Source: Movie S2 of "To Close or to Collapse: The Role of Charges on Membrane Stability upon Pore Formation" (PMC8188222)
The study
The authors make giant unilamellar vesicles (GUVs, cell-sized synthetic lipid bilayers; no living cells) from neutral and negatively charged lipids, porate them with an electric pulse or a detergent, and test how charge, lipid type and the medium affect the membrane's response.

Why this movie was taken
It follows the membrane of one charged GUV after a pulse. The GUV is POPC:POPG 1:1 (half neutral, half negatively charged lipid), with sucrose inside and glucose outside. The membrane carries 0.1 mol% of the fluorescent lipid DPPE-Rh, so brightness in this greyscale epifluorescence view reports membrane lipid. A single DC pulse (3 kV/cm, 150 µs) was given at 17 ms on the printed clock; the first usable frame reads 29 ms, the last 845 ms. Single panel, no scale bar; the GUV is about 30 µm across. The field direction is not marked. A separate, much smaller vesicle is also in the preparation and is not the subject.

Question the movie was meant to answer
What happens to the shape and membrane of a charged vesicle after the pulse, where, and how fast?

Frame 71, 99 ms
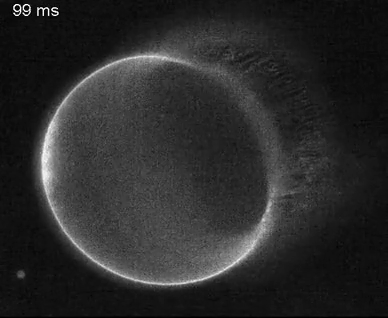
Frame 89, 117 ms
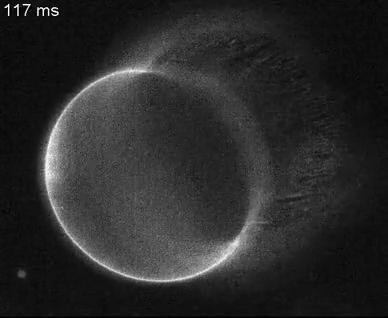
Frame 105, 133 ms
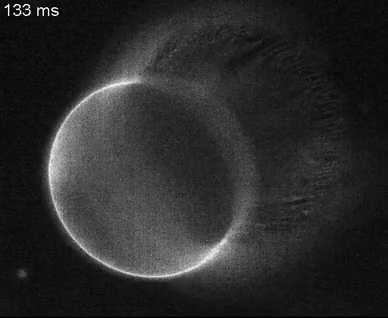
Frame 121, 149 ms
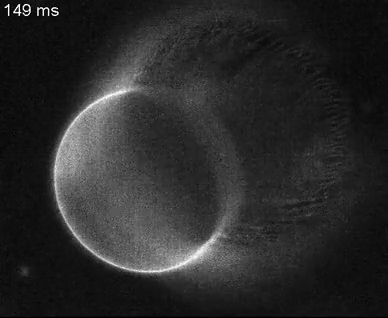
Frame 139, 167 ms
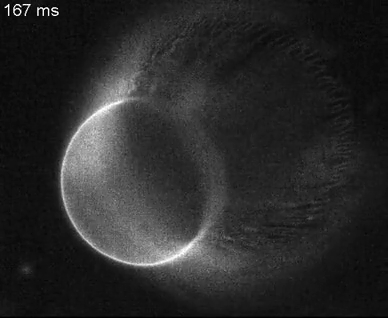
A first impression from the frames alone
The distant lipid spot acts as a flow tracer: it moves toward the collapsing sac, then reverses outward. Seen: from about 97 to 221 ms the spot shifts roughly 1 µm toward the sac (rough contact-sheet estimate, scaled to a 30 µm vesicle). It also goes out of focus. After about 261 ms it moves back out, and by 481 ms it is near its starting place. It is briefly crisp again around 425-449 ms. Over 261-481 ms the sac shifts slightly the opposite way, toward its mouth, and the fringe on the mouth side keeps drifting outward, so a simple translation of the field does not explain the reversal. Established: at this scale viscous fluid follows the moving membrane almost instantly, so inflow behind the retreating closed wall is expected. Inference: the reversal is not expected once the sac has merely slowed. It could mean the shed lipid mesh swells, the released denser sucrose sinks and spreads, or the fluid recoils as stretched strands relax. The notes use the spot only as a focus and late-drift reference.

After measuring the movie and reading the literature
Bystander vesicle drawn in, then drifts out again
In one movie, one tiny bystander vesicle moved about 1.2 micrometres toward a bursting giant vesicle while it emptied and then moved out again, and the way out is probably mostly a background drift rather than a recoil, although the cause was not tested directly.

When the charged giant vesicle bursts, its closed side retreats and its interior empties through the mouth. One small fluorescent vesicle outside the closed side (1 tracer, 1 event) can report what the surrounding fluid does. The tests that would settle the cause cannot be run here: no beads, no undisturbed control, no second free tracer. In the 4 other movies opened, 0 repeat the path and none is a fair test.

Seen: the spot moves 1.2-1.3 um toward the shrinking sac between 101 and 239 ms and then out, regaining its earlier distance near 475-485 ms. Blur controls show the lateral path is not made by defocus.

The inward leg is ordinary: it accompanies the fall of the sac radius from 120 to 38 px, and fluid must fill the volume vacated.

The outward leg is probably mostly drift (about 60%). The spot was already moving outward at about 0.064 px/ms from the first frame, steadily, while the vesicle's shape relaxation slowed fourfold. It ran past its starting place, ending at 158-161 px against 142 px, which argues against elastic recoil. After collapse the debris translates the same way; removing this takes away about 60% of the spot's outward speed. Drift plus a sink fits the path to about 1 px.

Several measurements go against this. Outward motion starting only at 240 ms fits equally well. Drift changes in size and direction, and a constant one misses the final y by about 8 px. Whether the early drift was shared by anything else could not be decided, since the vesicle was deforming. The same ellipse fits imply roughly 11% volume loss by 71 ms and 23% by 89 ms, yet the spot turned inward only after about 97 ms, so the sink model is too simple. At 299-379 ms the debris field does not predict the spot's direction.

The first reader is right that translation alone is not enough: about 2 um/s remains outward, and the debris spreads at about 0.0002 per ms. Swelling tubules or spreading sucrose could do this, but the spread is only two to three times the method's error, and focus moved at 379-429 ms.

I found no mention of outside flow in the passages, Figures 1 and 5, Figures S1-S2 or movie legends. The nearest opened paper, PMC11481189, models viscous loss around an exploding vesicle; no tracer appears in the passages seen. The observation is sound; a distinct reversing flow is not established.

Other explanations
1. Swelling or spreading debris cloud pushes fluid outward: 35% as a minor contributor, 20% as the main cause of the return. For: debris gradients of 0.0002 (x) and 0.00026 (y) per ms at 379-449 ms predict (-0.061, 0.040) at the spot, observed (-0.053, 0.028); remainder about 2 um/s. Against: extrapolated, focus moving, gradient only 2-3 times the method's error, and the remainder is about 40% of the return.
2. Released sucrose sinking and spreading: 15% as a contributor. Order-of-magnitude estimate a few um/s (inference; 0.2 M sucrose), with dilution by diffusion. Untested.
3. Strand recoil: 5%. Motion runs past the starting point to the end.
4. Defocus artefact for the lateral path: under 5%. Depth is not calibrated: the sac edge stays sharp as the spot blurs, suggesting the spot changed depth, but the re-sharpening at 379-429 ms coincides with mesh texture changes, i.e. a focus move.
5. Translation of the whole field alone: under 3%. Mesh and spot move differently during collapse.

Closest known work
PMC11481189 (opened at passages) is nearest among those opened: vesicle explosion with a model including viscous loss in the aqueous solution near the membrane as the pore expands. Same setting; no outside tracer in the passages seen. PMC8188222 (source, opened): same event, content release, no outside flow. PMC10919074 (opened at passages): same pulse and bursting of charged vesicles, no outside flow. PMC4197780 and PMC9040846: search openings only. Searches covered titles and abstracts of open papers. Left as new: one measured bystander path (n = 1).

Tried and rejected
Fixed-window phase correlation across the collapse: low correlations near the moving wall, so only post-collapse tiles are used. First attempt failed on a library argument. Search for a second free tracer: only specks at the frame border or compression-level candidates. One constant drift for the whole movie: rejected by the final y. Test of whether the vesicle shares the early drift: its fitted centre moves (-0.29, +0.16) px/ms, but the left wall moves +0.19 and the right -0.80, so this is shape change and pore opening and cannot decide. Tile control: imposed (-0.030, 0.022) recovered as (-0.0305, 0.0185), with spurious gradients to 0.00008 per ms.

